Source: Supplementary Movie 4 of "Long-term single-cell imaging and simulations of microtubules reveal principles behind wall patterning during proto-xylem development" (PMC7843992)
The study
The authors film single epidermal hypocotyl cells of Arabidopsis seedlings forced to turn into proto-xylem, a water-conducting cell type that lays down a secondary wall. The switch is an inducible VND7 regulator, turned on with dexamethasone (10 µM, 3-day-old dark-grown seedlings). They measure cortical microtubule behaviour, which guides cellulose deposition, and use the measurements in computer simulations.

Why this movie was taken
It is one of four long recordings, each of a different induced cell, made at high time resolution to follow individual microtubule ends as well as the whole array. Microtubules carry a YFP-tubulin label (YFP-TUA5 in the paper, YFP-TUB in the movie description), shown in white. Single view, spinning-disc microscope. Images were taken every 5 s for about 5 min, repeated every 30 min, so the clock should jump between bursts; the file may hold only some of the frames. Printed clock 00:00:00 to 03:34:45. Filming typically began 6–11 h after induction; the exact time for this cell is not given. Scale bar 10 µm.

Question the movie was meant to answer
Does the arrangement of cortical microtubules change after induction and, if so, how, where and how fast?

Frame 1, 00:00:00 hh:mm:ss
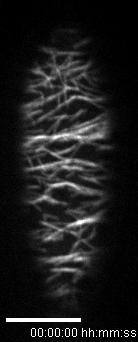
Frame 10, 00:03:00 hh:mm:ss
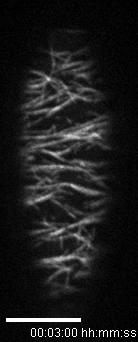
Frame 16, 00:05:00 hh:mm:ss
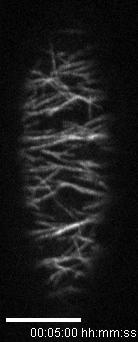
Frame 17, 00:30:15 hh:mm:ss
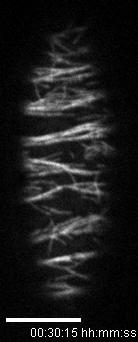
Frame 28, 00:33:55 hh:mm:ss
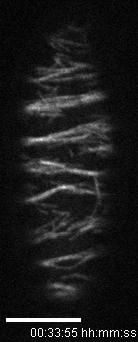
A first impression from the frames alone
The bend of one band is already present before banding and outlives the turnover of its microtubules. Seen: at 00:00:00 a bundle at this site already has an arch with its crest near mid-width. A similar arch is there at 00:30, at 01:00, and again from 02:30 to 03:34, even though one arm had broken down to a tangle at 02:00. Established: cortical microtubules are stiff and turn over in minutes, so a bundle left alone should tend to straighten. Inference: something other than individual polymers preserves both place and bend. Because the bend predates visible bands, newly made secondary wall is a poor sole explanation. Candidates are a primary-wall or membrane feature, a surface bump, or continuous templating by surviving microtubules. This goes beyond the notes' idea of a cue acquired after banding.

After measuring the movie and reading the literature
A bent band starts as a bent bundle
In one of four comparable cells, one microtubule stripe is bent where a bent bundle lay before the stripes formed, but the bend becomes shallower, vanishes in one of eight recording sessions and does not show that the cell stores the shape outside its microtubules.

The counts come first. One band in one of four burst-recorded cells shows the effect, in seven of eight bursts. None of 21 bent bands in the other three cells, nor the other two in this cell, keeps its bend from the first burst. The decisive tests, brief depolymerisation, photobleaching and a wall or membrane marker, cannot be run on this movie, and the 25-min gaps between bursts are unfilmed.

What is seen: before bands exist, a bundle arches across the cell with its crest near mid-width, and its left arm is being rejoined during the first burst. At 0:30 and 1:00 an arch occupies the same place. At 2:00 the band runs straight into its upper neighbour, leaving a faint tangle at the old right arm. At 2:30 the arm is back.

The bend changes. Its deviation from straight falls from 0.52 to 0.15 µm, mostly by 1:30, and its kink wanders by up to 1.6 µm. The final shape matches the first burst only at the 83rd-85th percentile against other heights in the same image, which is not significant; from 0:30 the match is strong, but the test is permissive, since it is just as strong at 2:00. The link to frame 1 therefore rests mainly on visual continuity.

I infer that surviving microtubules template new ones. The paper calculates lifetimes in this cell's bands of about 25-86 min, so complete replacement between bursts is not established. At 2:00 the right-arm site still holds signal in 16 of 16 frames, well above the adjacent gap. Microtubules bundle at shallow angles and nucleate from others, and later simulations let them follow bundles round bends.

Several measurements go against me. Flattening largely stops after 1:00-1:30; the left arm keeps its slope; the kink ends where it began. Calculated gap lifetimes are about 7-23 min, short enough that the tangle might not have seeded the arm. Residual signal would also be expected at a protected site. A membrane prepattern, raised but unproven by the authors, is therefore a serious rival. A fixed wall feature is less likely, not excluded.

In Movie 1, inspected by eye only, a converging pair merged instead of separating, as the paper describes for other bands. This cell's sequence is printed without comment in Supplementary Fig. 6a. What is new is only a measurement of one bend and of one arm's loss and return. That is a single case of known band readjustment, and no evidence for stored shape.

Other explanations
1. Membrane prepattern or spacing rule holding the right arm at its place (about 22%). FOR: the arm returned at y about 190 after the band was diverted, the late plateau and the kink's return; the authors raise an unproven prepattern and merging of incoherent bands. AGAINST: no marker was filmed; the site never emptied; in Movie 1 a converging pair merged instead (1 case, by eye).
2. Fixed wall or surface feature (about 6%). FOR: same site for 3.5 h; kink 62 px at start and 63 px at end. AGAINST: bow falls by about two thirds, and a straight band crosses at 2:00. Not excluded, as no wall was imaged in this cell.
3. Chance resemblance of frame 1 and the final band (about 6%). FOR: burst-1 match only at percentile 83-85. AGAINST: the passage from burst 1 to 0:30 looks continuous, though 25 min between them is unfilmed.
4. Projection or tilt (about 1%). AGAINST: the neighbouring band is straight in the same late frames.

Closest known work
Nearest: PMC7843992 (source, opened): the same event is printed in Supplementary Fig. 6a; shifting, merging and fixed positions are reported. Left as new: only the measurement of this one bend and of the loss and return of its arm.
PMC11811878 (opened, passages): simulations with flexible microtubules; microtubules follow bundles round bends, plant microtubules look less straight than their isolated stiffness implies, nucleation feedback maintains bands, ROP pattern and array co-align. Same mechanism; no filmed bend.
PMC9065968 (review, opened, passages): wall patterning and ROP prepattern; no inherited bends in the passages read.
PMC12425394 (not opened, listing only): nucleation and cell geometry. Other searches gave no closer title or opening.

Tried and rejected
Drift and saturation as causes. Bend inheritance as a rule: 0 of 23 controls. Steady straightening throughout: withdrawn, since the decline stops after about 1:00-1:30. A wholly fixed left end: withdrawn, since the midline at x = 45 moves from y 197 to 190-194. Early curvature of other bands as a control: rejected, because traces jump between crossing bundles. Template score as proof of persistence: rejected, because it is high at 2:00 as well.

